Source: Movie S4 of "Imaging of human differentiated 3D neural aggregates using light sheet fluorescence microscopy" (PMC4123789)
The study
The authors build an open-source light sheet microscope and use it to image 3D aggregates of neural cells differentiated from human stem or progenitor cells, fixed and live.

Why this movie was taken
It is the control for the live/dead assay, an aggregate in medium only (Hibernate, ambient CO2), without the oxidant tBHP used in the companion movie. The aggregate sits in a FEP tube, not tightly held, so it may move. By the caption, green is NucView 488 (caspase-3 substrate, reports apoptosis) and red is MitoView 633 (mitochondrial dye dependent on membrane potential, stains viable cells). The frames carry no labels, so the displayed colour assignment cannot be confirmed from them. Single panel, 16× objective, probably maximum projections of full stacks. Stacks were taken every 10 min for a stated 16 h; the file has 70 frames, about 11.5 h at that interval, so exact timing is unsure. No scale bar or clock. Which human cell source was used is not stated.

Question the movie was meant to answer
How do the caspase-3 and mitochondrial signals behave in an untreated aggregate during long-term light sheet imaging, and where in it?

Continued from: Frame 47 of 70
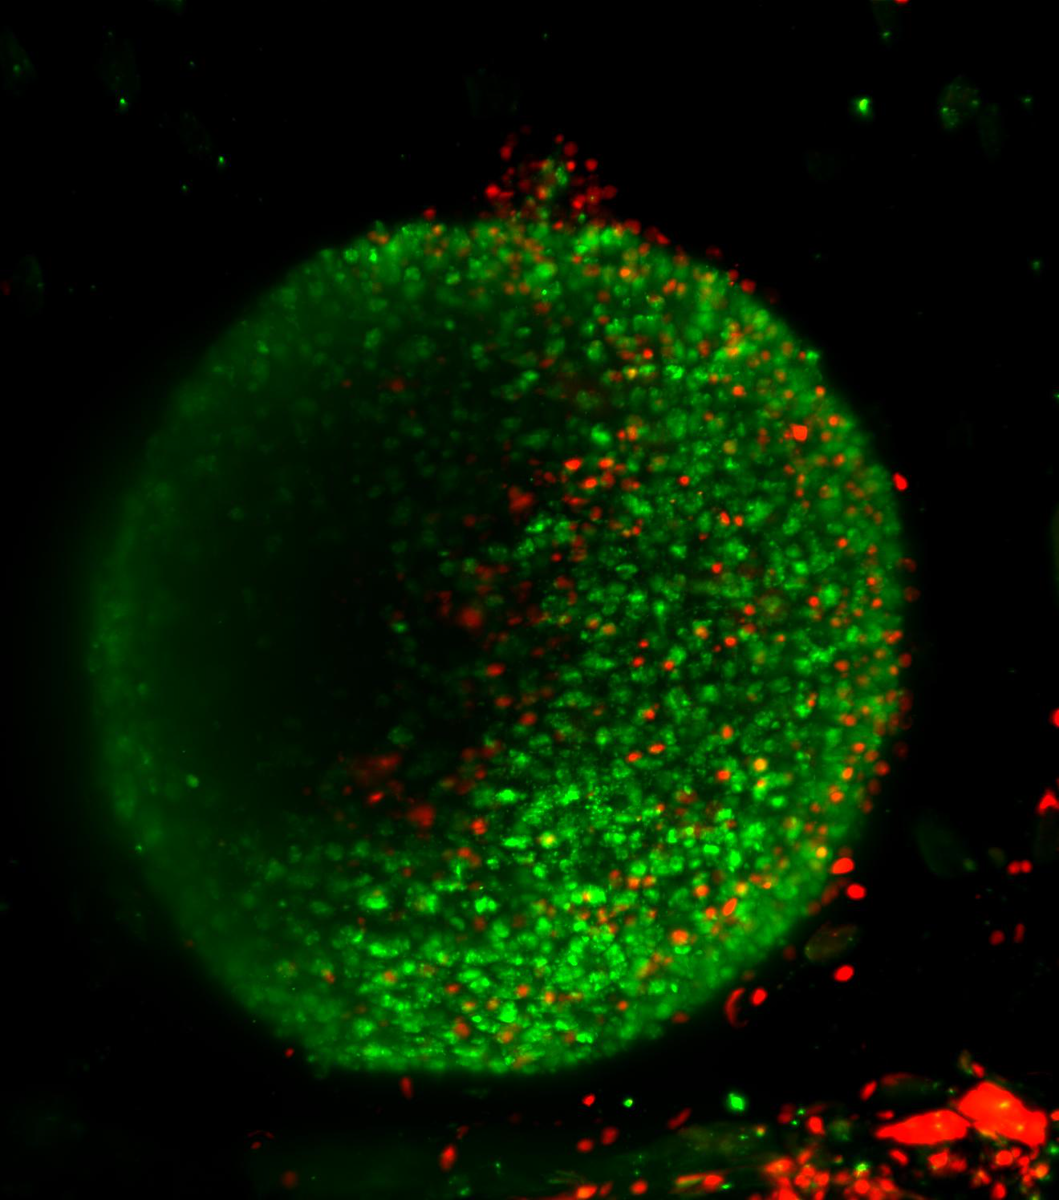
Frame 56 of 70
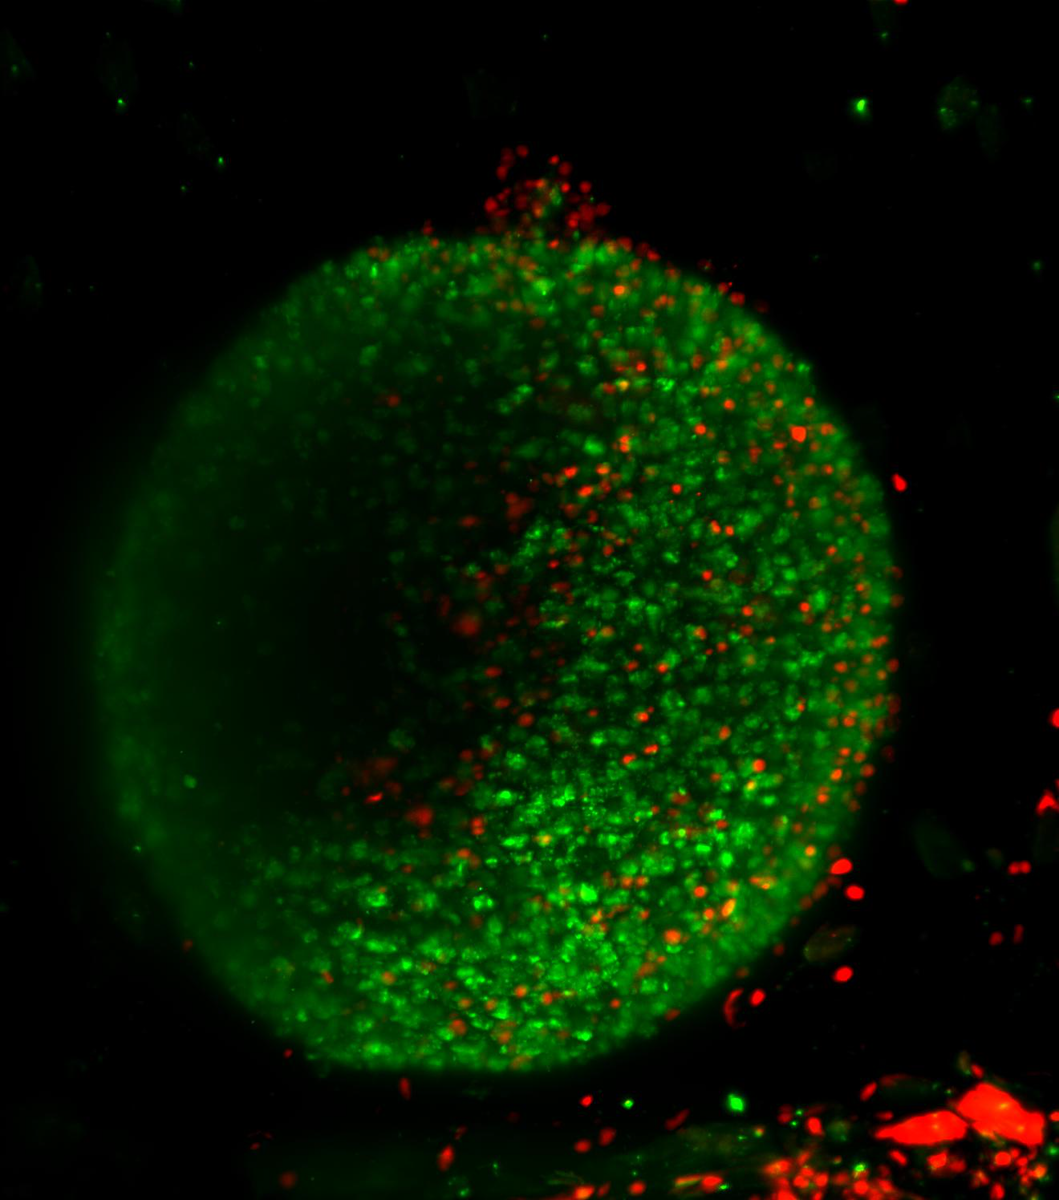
The aggregate keeps contracting at about the same pace: over roughly 90 minutes at the stated interval its diameter falls by another 2%. Cells near the tuft pole move furthest, inward and slightly toward the dim half, while those in the lower region barely shift. That graded, convergent movement fits tissue shortening better than a rigid drift, though some rolling may add to it. One large NucView-type body near the bright-side rim stays fixed as its neighbours slide past, so it probably lies outside the living layer, like the stranded cell beyond the rim.

Granular, MitoView-type signal keeps fading in every region, by about a seventh in this interval, and the lower region again loses as much as the rest. Cells may be losing polarisation or dye throughout the visible layer. Fainter free bodies outside also fade, by about a tenth, so bleaching or weaker illumination probably contributes.

The compact bodies beside the deep clusters, which had brightened, do not brighten further or multiply. This weakens the idea of new apoptosis there, and no death wave appears elsewhere.

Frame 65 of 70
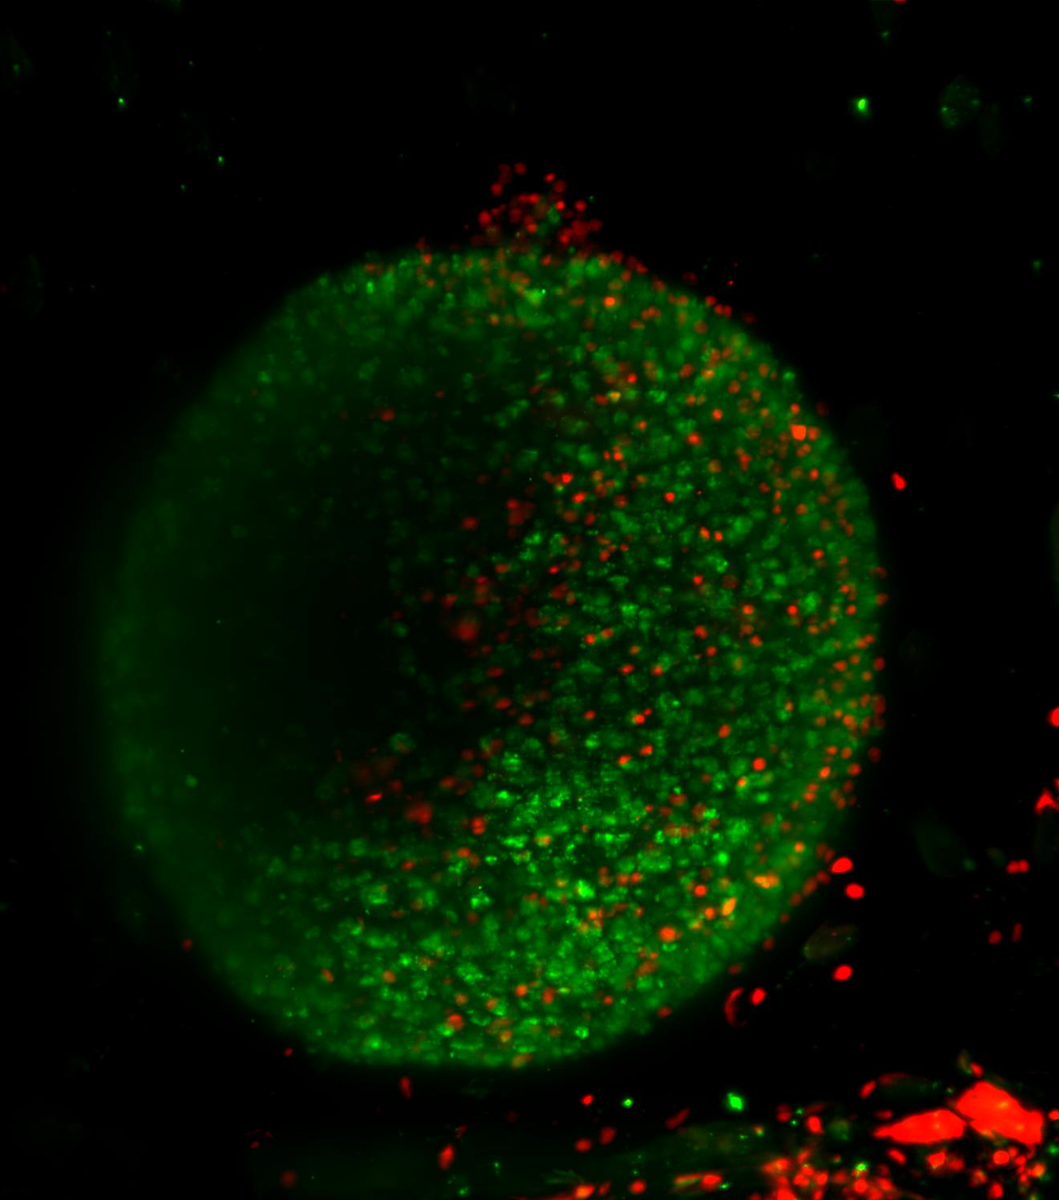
The aggregate is still contracting, by a little over 2% in diameter over roughly 90 minutes at the stated interval, with no sudden step. Cells at the tuft pole and the bright-side rim move furthest inward, and those near the opposite pole and on the dim side move much less, all keeping their neighbours. The tissue is therefore shortening toward a nearly fixed base, so that side may rest on or stick to the tube. Sustained junctional tension or slow volume loss could drive this. The large NucView-type body stays fixed and lies closer to the receding rim, again suggesting it is outside the living layer.

Granular, MitoView-type signal keeps fading, by about a sixth and much alike in the upper and lower regions. Free bodies outside fade too, by about a tenth, so part of the loss probably reflects bleaching or weaker illumination and part may reflect lower polarisation or dye loss. NucView-type nuclei neither multiply nor spread, and the tuft rides down intact, so no death wave appears this late in the control.

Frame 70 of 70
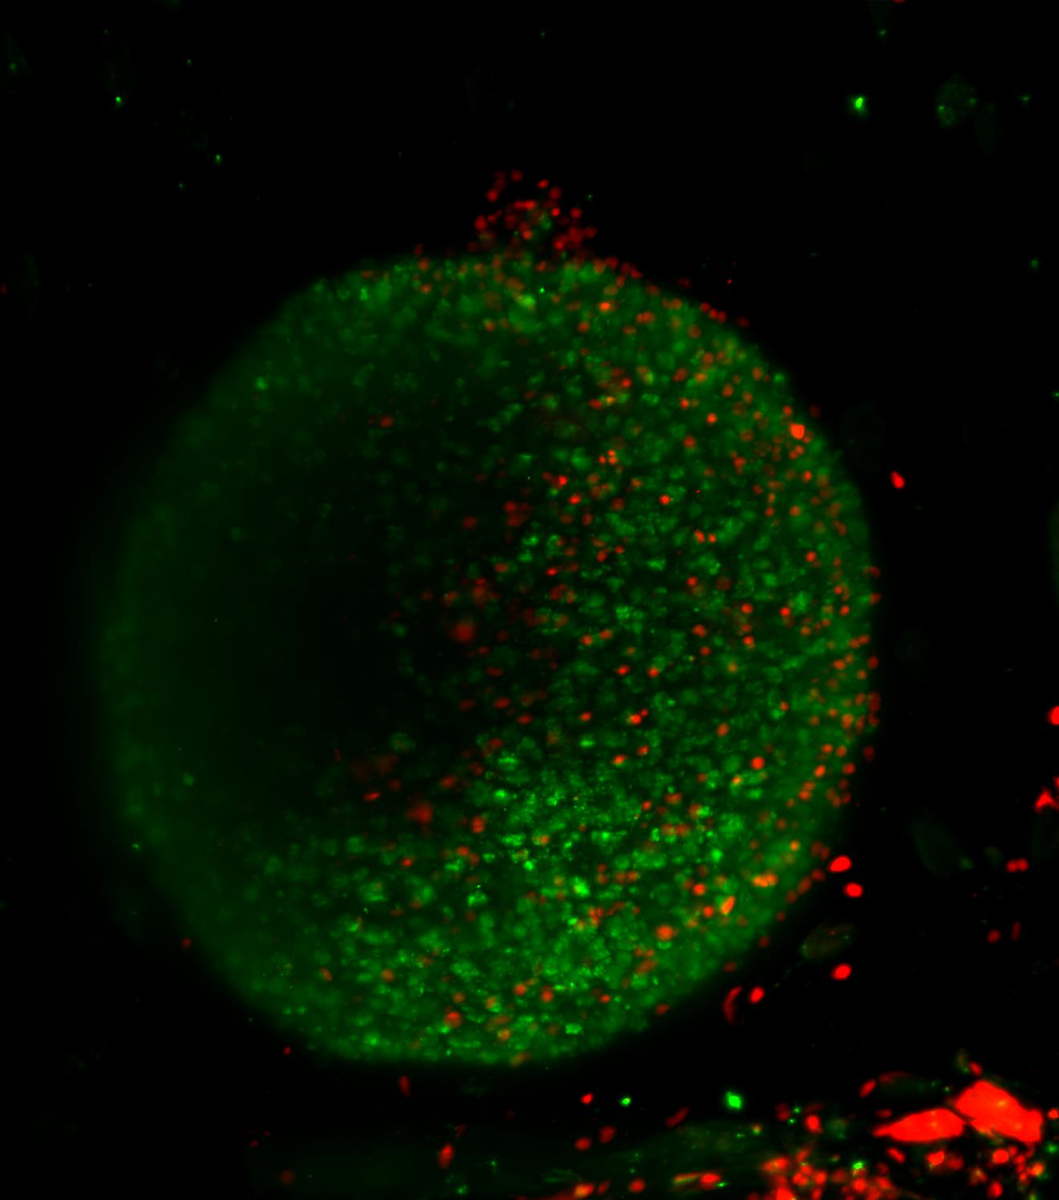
The aggregate ends the recording still contracting at its slow, steady pace, losing about 1% more diameter over roughly 50 minutes at the stated interval. Cells at the tuft pole and bright-side rim again move inward with their neighbours, while the opposite pole and dim side barely move. This fits sustained junctional tension against a nearly fixed base, though slow volume loss remains possible. The tuft rides down without visibly shedding cells.

Granular, MitoView-type signal dims by another tenth across the bright half, but many cell bodies still hold it, most strongly in the lower region. NucView-type nuclei keep their places and dim by a similar amount, with no new cluster appearing.

On my marker reading, which the tBHP companion movie supports, this untreated aggregate carries apoptosis present from the start, mainly scattered near the visible surface and in loose cells, without a spreading wave. Its living layer may lose some polarisation or dye, but free bodies outside the tissue fade too, so the movie cannot separate that from bleaching or weaker illumination. The core stays unresolved.

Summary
The aggregate is an avascular ball of human neural cells supplied only by diffusion. MitoView collects in polarised mitochondria, and NucView lights nuclei once caspase-3 is active. I read the granular cell bodies as MitoView and the compact ovals as NucView. This reverses the caption's colours, but the companion tBHP movie supports it: there compact bodies about double while granular signal falls to roughly a quarter.

The tissue contracted as one connected mass, losing 12–13% of its diameter over roughly 11.5 h at the stated 10 min interval. About 3% went in the first 40 min and about 1% more in the next hour. Contraction then nearly paused, resumed after about 3 h, and from about 6 h ran at roughly 2% per 90 min. Later movement was greatest at the tuft pole and bright-side rim, while the opposite pole and dim side barely moved. Junctional tension is a likely cause, but water or cell volume loss would fit.

Granular signal faded gradually from about 2 h, to roughly half or a little less by the end. The lower region, clipped at first, stayed strongest but fell like the rest from about 6 h. Compact bodies were present from the start and mostly kept their places while dimming, fastest in the first 100 min. No wave spread.

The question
The movie answers partly. Neither signal rises in the untreated aggregate. Granular signal is strongest at the rim and lower region and declines (frames 1, 38, 56, 70). Compact signal stays scattered through the visible surface, deep clusters and tuft (frames 1, 11, 70). The number of compact bodies visible at one fixed brightness falls by about half, where tBHP makes it double, so background apoptosis does not visibly increase here.

The fade cannot be read as lost viability. Fainter free bodies outside the tissue also dim, to about 40–65% of their starting signal, so bleaching or weaker illumination explains an unknown share of it. Granular signal does fall faster with tBHP, to under 60% by about 3.3 h against 85% or more here, while free bodies in that movie stay near 90%. Clipping makes the control's early loss look smaller than it was. Uncertain timing and the optically obscured core prevent a firm viability estimate.

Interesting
First, contraction is fast, pauses, then resumes and becomes one-sided. If it were equal in all directions, volume would fall by about a third. In the tBHP movie the tissue does not shrink and even expands by a few per cent, so contraction may need healthy cells; this rests on one aggregate control and one touching pair, differently held. Tension, osmotic loss and adhesion to the tube are guesses. Blebbistatin or a ROCK inhibitor, matched osmolarity and embedding in soft gel would separate them.

Second, granular signal fades while cells stay in place. Mild depolarisation is possible, but so is bleaching: in other cells MitoView 633 lost up to 15% over 80 scans at higher dye doses (PMC10627182). The grains that emerge within cell bodies partly reflect clipped cells coming into range, so they do not show fragmentation. Compare sparsely illuminated aggregates, add FCCP for maximal depolarisation, and use a potential-independent mitochondrial label.

Third, the tuft holds many compact bodies around a granular strand that shortens as the tuft slumps. It could be a site where dying cells are shed, or a failed outgrowth that retracts. This is speculative, since no clear shedding was seen. Staining for cleaved caspase-3, βIII-tubulin and GFAP would distinguish these.

